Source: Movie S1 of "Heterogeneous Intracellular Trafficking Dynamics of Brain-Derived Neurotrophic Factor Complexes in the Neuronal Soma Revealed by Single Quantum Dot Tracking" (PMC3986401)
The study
The authors attach BDNF to quantum dots (QDs, bright, photostable particles that blink on and off), let it bind TrkB receptors on live cultured rat nodose ganglion sensory neurons, and track single complexes at the membrane, in processes and in the cell body.

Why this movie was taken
It is the example of a complex at the plasma membrane. Neurons got a 1–2 min pulse of QD625-BDNF and a wash; the tracked segments come from about 3–12 min after the pulse. Green: QD-BDNF. The other channel, apparently the blue one, is Alexa 488-WGA, a plasma membrane label, recorded simultaneously. Red line: computed track of one complex. Single panel, widefield epifluorescence at 37°C, one fixed z plane (caption: mid-height of the cell body; the text says membrane near the cover glass). The printed clock runs 0 to 11.081 s; the caption says 9 frames/s, but the frame count and clock suggest about 22. Scale bar 2 µm.

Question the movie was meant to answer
How does a single QD-BDNF complex at the plasma membrane move over time?

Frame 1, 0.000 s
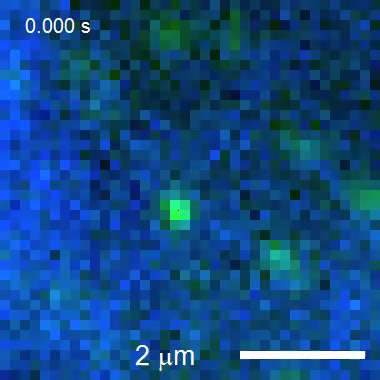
Nodose neurons are visceral sensory cells, and many depend on BDNF, which they detect through TrkB, a receptor tyrosine kinase at the surface. In other work, the BDNF dimer pairs two TrkB molecules, whose kinase domains phosphorylate each other; the active complex can then be endocytosed and carried along microtubules as a signalling endosome. Before that, it sits in a fluid membrane where lipids, the cortical actin skeleton, scaffolds and clathrin-coated pits could let it diffuse, confine it or hold it still. The experiment follows that membrane stage, minutes after a brief ligand pulse, by tracking one QD-BDNF.

At time zero, the tracked complex is a compact QD-BDNF spot lying within WGA-labelled surface. Its width, roughly 0.3–0.5 µm, is set by diffraction, so it cannot reveal the size of the complex or the number of receptors bound; blinking would support a single QD. Several dimmer spots nearby are probably other QD-BDNF complexes, out of focus or partly dark. WGA signal is broad and uneven, stronger along one side, with no sharp membrane edge, so overlap alone cannot exclude a complex just beneath the membrane. The track is only a starting point: free, confined and directed movement all remain possible.

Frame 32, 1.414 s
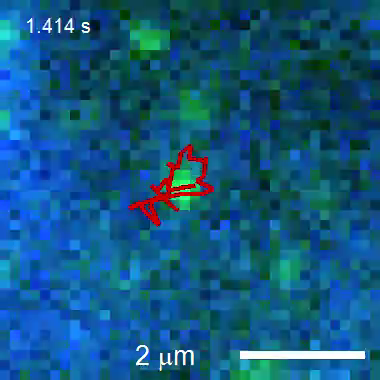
The QD-BDNF complex is wandering laterally rather than sitting anchored or being hauled along a line, as expected for ligand on receptors free to diffuse in a fluid membrane. It drifts to one side, crosses over by 0.73 s, then loops round and by 1.41 s is back over its earlier path. It has explored roughly 1.3 µm each way, yet lies less than 0.5 µm from its start. A motor pulling steadily at about 1 µm/s would have carried it farther, so directed transport is unlikely here.

The steps suggest a diffusion coefficient of a few tenths of a µm²/s (my rough estimate). A QD loose in medium would move much faster and leave focus, so membrane attachment fits. Cortical corrals remain possible, since returns also occur by chance.

The complex dims to roughly 60% for single frames near 0.27 and 0.46 s and recovers at once, probably from blinking or slight defocus. A step of about 0.6 µm, the longest so far, directly follows the first dip and is therefore a less certain link.

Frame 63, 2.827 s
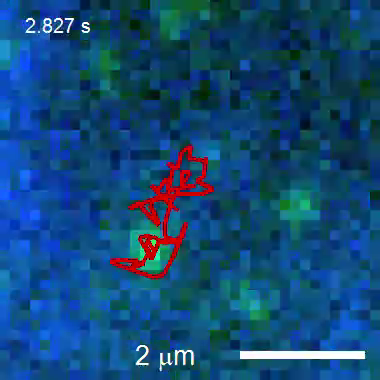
The complex leaves its first patch of membrane and explores a neighbouring one, so whatever surrounded it at the start was not a closed corral. It is about 0.8 µm away by 1.64 s, then stays within roughly 0.4 µm from about 1.73 to 2.19 s. Longer steps follow: out toward its starting patch, across by 2.37 s, to the far side of the new patch by 2.46 s in one step of nearly 0.7 µm, and back over the earlier pause site by 2.83 s. Net displacement is about 1.1 µm in 1.4 s, close to what my earlier diffusion estimate predicts, and the reversals still argue against steady motor transport.

The alternation of small and long steps could reflect TrkB hopping between actin-bounded compartments or briefly touching a scaffold or coated pit. But a dwell of half a second this loose is also common by chance in free diffusion. Any binding was brief, since the complex left again. Its signal is fainter and more spread at the end, probably from slight defocus, blinking or motion blur, so those positions are less precise.

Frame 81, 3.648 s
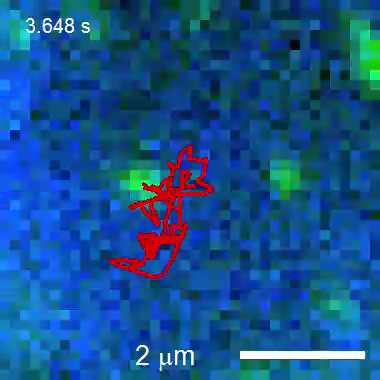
The QD-BDNF complex returns to the first patch of membrane, so exchange between the two patches runs both ways. Until about 3.10 s it moves only 0.2-0.3 µm around its earlier pause site. It then crosses about 0.5 µm sideways by 3.24 s, travels back through the gap between patches by 3.51 s, and reaches the side of its original area at 3.65 s, about 1.1 µm from where this interval began.

A second dwell at the same site slightly strengthens the case for a local feature that slows TrkB, perhaps an actin corral, scaffold or coated pit. Diffusion in two dimensions also revisits places by chance, and escape shows any hold was temporary. Retracing its ground fits neither sustained motor transport nor lasting capture for endocytosis.

A neighbouring QD-BDNF spot wanders along a different path, so drift of the whole cell cannot explain the motion. The tracked signal is compact and bright again, suggesting that its earlier fading was temporary blinking, defocus or blur.

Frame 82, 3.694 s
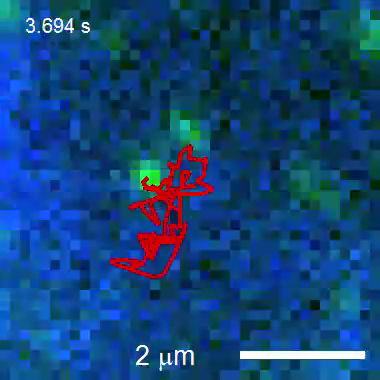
The QD-BDNF complex takes only a short step, roughly 0.1-0.2 µm along the side of its original membrane patch, in the single 46 ms frame. Diffusion at my earlier estimate predicts about 0.2 µm per frame, so this is ordinary lateral wandering. One small step cannot reveal binding or confinement.

The surroundings change more. A fainter QD-BDNF signal appears just beyond the far edge of the explored area, nearly 1 µm from the tracked complex, while the neighbour on the other side becomes dim and spread out and another near the field edge also fades. Each could be blinking, movement out of focus or blur from a fast step; one frame cannot separate these, and none is evidence of BDNF unbinding or endocytosis. The tracked complex stays bright and compact, so this link is fairly secure, but a second spot within reach makes an identity swap possible if either one blinks.

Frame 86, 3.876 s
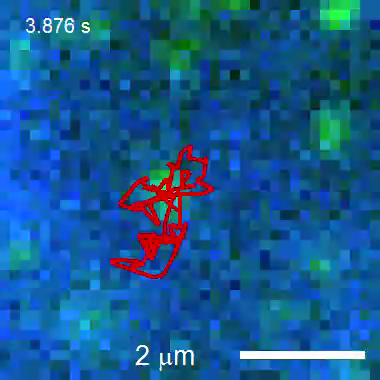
The QD-BDNF complex keeps diffusing laterally and reverses again: after barely moving until 3.74 s, it steps outward about 0.4-0.5 µm by 3.79 s, then turns back and is among its older tracks by 3.88 s. The long step is about twice what I would expect per frame, but diffusion should produce a few such steps in a track this long. It carries the complex onto a little new membrane at the side of its first patch, so that edge was not a firm barrier. The immediate reversal again gives no support for motor transport.

The tracked signal fades and finally stretches to nearly 0.8 µm, probably from movement during the exposure, although overlap with a second QD-BDNF could look similar. The faint neighbour came within about 0.9 µm before disappearing, so the last position is less secure. The other neighbour becomes compact again and keeps moving, so its earlier fading was temporary, probably blur, blinking or defocus rather than ligand loss.

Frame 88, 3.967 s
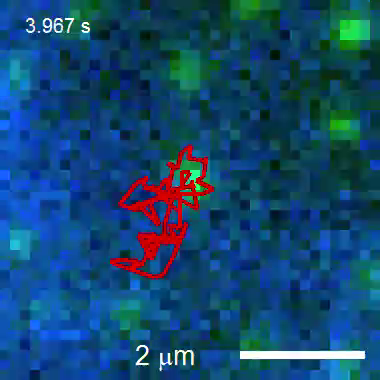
The QD-BDNF complex is in a quicker stretch of the same lateral wandering. It crosses its first patch by 3.92 s, reaching a little new membrane beside the gap between the patches, then turns sharply and is back over older tracks on that side by 3.97 s. The two steps are roughly 0.6 and 0.5 µm, and a similar long step led into them. Together with the step at 3.79 s, this could mean a spell free of obstacles or brief binding, or that my diffusion estimate is slightly low. A few steps cannot separate these from chance, and the sharp turn again does not fit steady motor transport.

The signal is compact and bright at 3.92 s, with no second spot emerging beside it. This favours motion blur over overlap for the earlier stretching, although a partner that blinked off remains possible, so an identity swap is not excluded. Neighbouring QD-BDNF spots shift in other directions, so the turn is not whole-cell drift.

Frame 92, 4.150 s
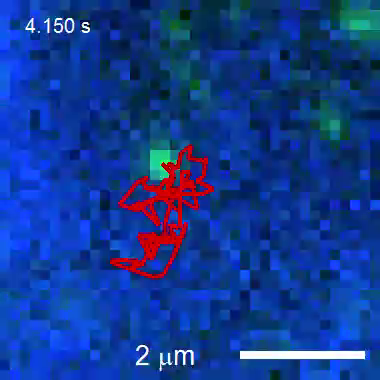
The QD-BDNF complex is still diffusing within its first membrane patch, with no sign of capture or a steady pull. It steps about 0.4 µm toward the gap between patches by 4.01 s, barely shifts (roughly 0.1 µm) by 4.06 s, then turns back about 0.4 µm by 4.10 s and a further 0.3 µm to lie just outside its older tracks at 4.15 s. Net displacement is only about 0.5 µm, and the turn near the gap did not lead to a crossing. That could reflect a leaky actin boundary, but one turn is equally expected by chance.

The complex is dimmer during the turn, so those positions are less certain, but compact and bright afterward. The nearest clear neighbour stays well over 1 µm away, making an identity swap less likely here. Another QD-BDNF spot stays within roughly 0.3 µm, possibly on a slower or more confined receptor, though a spell this short also occurs in free diffusion. The neighbours' final fading coincides with a field-wide contrast change, so it is not evidence of ligand loss.

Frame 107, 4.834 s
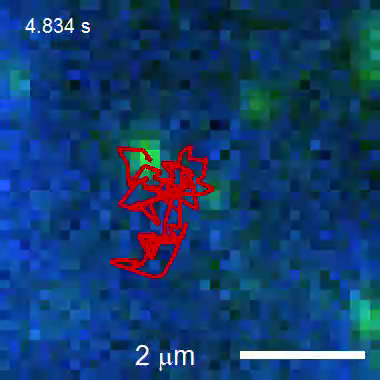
The QD-BDNF complex makes a loop out onto new membrane beside its first patch and comes back, ending only about 0.2-0.3 µm from where this interval began. It falls to about a third of its brightness in a single frame at 4.29 s and is compact and bright again by 4.33 s. A drop that deep and brief fits single-QD blinking, though defocus or blur could contribute. It then shifts about 0.5 µm outward by 4.61 s in modest steps, moves another 0.5 µm by 4.70 s, and by 4.74 s has already turned back. Extending past its old limit argues against a fixed corral edge there, and the reversal again gives no support for motor transport.

A fainter QD-BDNF spot approaches to within about 0.6 µm at 4.47 s, its signal nearly merging with the tracked one, and is still only about 0.7 µm away at 4.56 s. With the dim frame just before, this makes an identity swap possible, although the tracked spot stays the brighter of the two. They are roughly 1 µm apart by 4.70 s, so there is no sign of lasting association between complexes.

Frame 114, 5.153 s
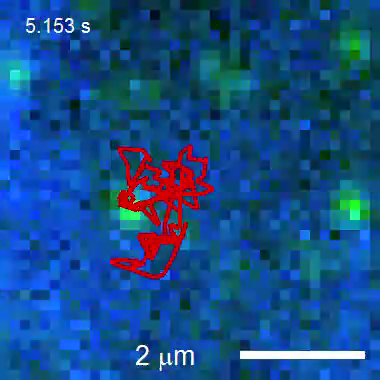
The QD-BDNF complex goes from fast wandering to local jitter. It steps about 0.6 µm back from its recent loop by 4.88 s, then from about 4.93 s stays within roughly 0.3 µm at the side of its first patch. TrkB may be held briefly in a small actin corral, by a scaffold, or at a coated pit. But a freely diffusing complex with this mobility would show a quarter-second dwell this loose several times in a track this long, so trapping is not needed to explain it, and the dwell is far too short to show endocytosis. It lies well away from the earlier dwell site, so no single spot seems responsible.

Meanwhile, one neighbouring complex moves about 1.7 µm, if its spots are one QD, and another keeps shifting. The slowing is therefore local rather than a change of the whole membrane. The tracked signal dims slightly, then brightens in place, probably from blinking or slight defocus.

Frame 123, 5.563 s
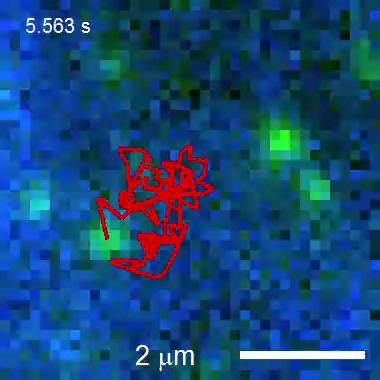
The QD-BDNF complex drifts out of its last dwell site, makes a much tighter stop, then leaves again. It has left by 5.20 s and reaches new membrane about 0.4-0.5 µm away by 5.29 s. It then barely moves, within roughly 0.1 µm, until 5.52 s. My diffusion estimate predicts about 0.5 µm over that time, and a freely diffusing complex would seldom show so tight a stop anywhere in a track this long, so this is the strongest sign yet of brief binding or a very small corral, perhaps through a scaffold, cortical actin or a coated pit. In PC12 cells, NGF-receptor complexes switch abruptly between mobile and immobile phases, the immobile ones depending on receptor kinase activity (PMC4307343). BDNF-TrkB may do the same, but nothing here reports signalling. In one frame, by 5.56 s, it moves about 0.5 µm toward the second patch but outside the earlier gap, so the hold was reversible and did not lead to capture.

The complex stays compact and nearly as bright while it pauses, so the stop is not a gap in its signal. A spot newly visible about 1.3 µm away at the end leaves a small chance of an identity swap. Neighbouring QD-BDNF spots shift meanwhile, so the pause is local.

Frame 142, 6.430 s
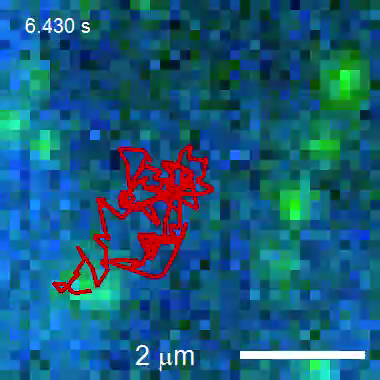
The QD-BDNF complex roams onto new membrane beyond both earlier patches, so its early back-and-forth did not mark the boundary of a lasting domain. It lingers within about 0.3 µm until 5.70 s, then reaches the far side of the second patch by 5.84 s, arriving by a route outside the earlier gap. It then zigzags outward until about 6.29 s and turns back roughly 0.6 µm by 6.43 s. Net displacement is about 0.9 µm in 0.87 s, as my diffusion estimate predicts. The outward trend resembles slow drift, but the zigzags and return fit diffusion better than motor transport.

The complex moves toward the side where WGA is stronger, and from about 5.9 s its signal is distinctly dimmer and often broader than before. Probably the membrane slopes or folds there and carries the complex out of the focal plane, which would also shorten its apparent path.

One neighbouring QD-BDNF travels about 1.4 µm to the membrane beside the first patch and then backs away, so reversals are not peculiar to the tracked complex. The nearby spot seen at 5.56 s vanishes, and the tracked signal is faint in several frames, so an identity swap remains possible.

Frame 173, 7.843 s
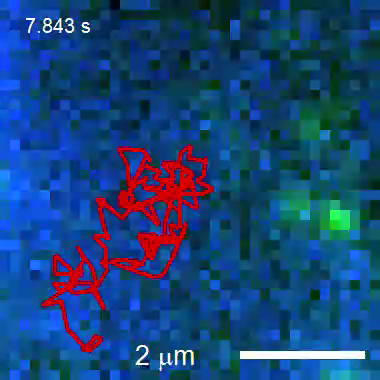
The QD-BDNF complex explores a third patch of membrane, then moves on, repeating the local roaming and escape seen in the first two. It steps outward about 0.4 µm, crosses back by 6.66 s and reaches the patch's far side by 6.89 s. It criss-crosses about 1 µm of membrane, then travels nearly 0.9 µm to new ground by 7.39 s. Leaky actin-bounded compartments could produce this, but so could free diffusion. Net displacement is only about 0.8 µm in 1.41 s, giving no support for sustained motor transport.

The complex lingers within roughly 0.3 µm as a broad, faint signal until about 7.57 s. After that no spot can be seen through 7.84 s and the track gains nothing, so it is unobserved rather than shown to be held. A held receptor that was still visible would keep adding small scatter. Blinking or defocus could hide it, and its disappearance does not show endocytosis or unbinding.

Neighbouring QD-BDNF spots converge by 6.89 s, then appear separate by 7.39 s. Their overlap probably reflects a chance encounter rather than stable receptor clustering, although blinking prevents secure identities.

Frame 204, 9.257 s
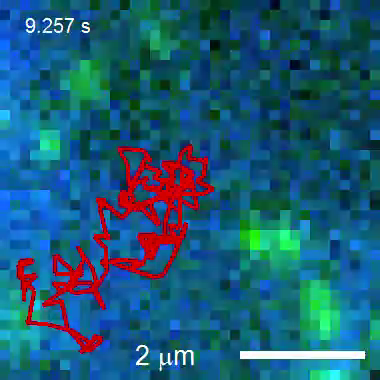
The QD-BDNF complex becomes visible again close to where it was lost and moves onto membrane on the side where WGA is stronger. A broad signal returns at 7.89-8.03 s about 0.2 µm from its last clear position at 7.57 s. If it is the same QD, it moved little in nearly half a second, when my diffusion estimate predicts about 0.7 µm. A small corral, scaffold or coated pit could have kept it there, but it was unseen for most of that time and could have wandered and returned. Whatever held it was reversible: it moves about 0.7 µm by 8.12 s and another 0.3-0.4 µm by 8.35 s, turns sharply by 8.44 s, then zigzags within roughly 0.6 µm of new membrane until about 9.1 s. Net displacement of about 1.2 µm in 1.41 s still fits diffusion, and the turns do not suggest motor transport.

The signal is visible but mostly broad from 8.48 s, so the earlier loss of a clear spot was not ligand release, if this is the same QD. It may be partly out of focus on sloping membrane. Another QD-BDNF lies at the WGA-rich margin about 1 µm away while the tracked one is faint, so an identity swap is possible. Other neighbours approach, overlap and appear separate again, consistent with chance encounters between mobile complexes.

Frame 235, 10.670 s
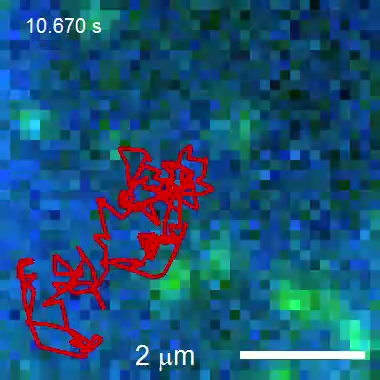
The QD-BDNF complex appears to go back to the membrane site where it had faded earlier, and is then lost. It heads back along its earlier path and past the old corner by about 9.4 s. The track then bridges some frames without a clear spot by one straight link of about 0.7 µm and reaches the edge of that site by 9.62 s, a net move of about 1.2 µm. This is fast but within the spread of diffusion, and returning to a place it had left argues against outward motor transport.

From about 9.67 to 10.0 s a broad signal stays within roughly 0.3 µm at that site. A second visit gives a little support to a local feature that slows TrkB, perhaps a small corral, scaffold or coated pit, but a third of a second with so diffuse a spot is weak evidence. The track gains nothing after about 9.94 s and no clear spot remains from about 10.1 s, so the following stillness is probably a lost track rather than a held receptor. Blinking, defocus, unbinding or endocytosis could each end the signal.

Neighbouring QD-BDNF spots keep shifting, some appearing beside the second patch, so other complexes stay mobile and visible.

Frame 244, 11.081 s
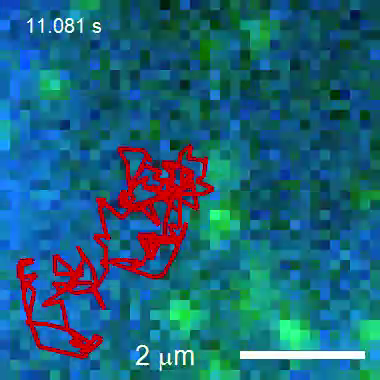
The QD-BDNF complex can no longer be followed: no clear spot lies at the end of its track, and the path is unchanged. A held receptor should still give small scatter from localisation error, so the track has ended. The loss could be blinking, defocus, unbinding or internalisation, and these frames cannot separate them.

Other complexes remain mobile. One wanders beside the second patch, while another appears to travel about 1.8 µm to the side of the first patch in about 0.4 s, faster than motors usually carry cargo, though two spots lie there at 10.94 s and identities could be swapped.

Over the movie, the tracked complex ended roughly 2.7 µm from its start, consistent with diffusion of about 0.3 µm²/s. It wandered laterally with reversible slow spells, of which only the stop at 5.29-5.52 s was both tight and clearly visible, and which could reflect actin corrals, scaffolds or coated pits. It showed neither sustained motor transport nor endocytosis.

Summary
BDNF engages TrkB on nodose neurons, and the ligand-receptor complex sits in a fluid membrane until it is released or internalised. In this movie one QD-BDNF complex wanders laterally for about 10 s. From 0 to 3.7 s it moves between two neighbouring patches and returns. Until about 5.3 s it mostly explores the first patch, with long steps, a one-frame dimming at 4.29 s that is probably blinking, and local jitter after 4.93 s. It barely moves from 5.29 to 5.52 s, then escapes. By 6.43 s it has reached a third patch, on the side where WGA is stronger. From about 5.9 s its signal is dimmer and broader, probably because sloping membrane carries it out of focus. It is not seen from about 7.6 to 7.85 s, reappears nearby, moves off and seems to return. Its signal is lost at about 10 s, roughly 2.7 µm from the start.

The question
The complex moves mainly by lateral diffusion, with a coefficient of about 0.3 µm²/s. While it is well seen, up to about 7.5 s, each step is almost independent of the direction of the last. The movie answers the question partly. Non-directed wandering is clear: at 3.694 and 4.834 s the complex is still back in its first patch, and the track at 6.430 s spreads onto new membrane by a zigzag route. Sustained motor transport is therefore unlikely. For comparison, NGF-bound TrkA dimers in neuroblastoma cells seem to diffuse at about 0.3 µm²/s (PMC4307343). Whether the pauses are real confinement is unresolved. Most are no tighter than free diffusion gives by chance, and the longest apparent ones coincide with missing signal. Membrane location is supported by WGA overlap but not proved in widefield. Endocytosis is neither shown nor excluded.

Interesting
The complex pauses reversibly, most convincingly within about 0.1 µm at 5.29–5.52 s, while bright and compact. So tight a stop would be uncommon in free diffusion. It could be an actin corral, scaffold or coated pit. NGF complexes on PC12 cells have immobile phases that depend on receptor kinase activity (PMC4307343). My confidence is low to moderate. Comparing many tracks with simulated diffusion including localisation error, then imaging labelled clathrin or actin, disrupting actin or blocking the kinase, would test it.

Mobility may differ between complexes: one neighbour stays within about 0.3 µm around 4 s while others appear to travel over 1 µm. Receptor identity (TrkB or p75NTR), receptor number or membrane slope could explain this. My confidence is low, because the slow spell lasts only about 0.3 s and the tracked complex shows similar ones. Longer tracks, receptor-specific blocking and three-dimensional tracking would help.

Neighbouring complexes overlap near 6.89 s yet appear separate by 7.39 s, which could mean that ligand-bound receptors meet without forming stable clusters. My confidence is low, since blinking and depth confuse identities. Two-colour QD-BDNF, tested for correlated movement after contact, would separate chance overlap from binding.

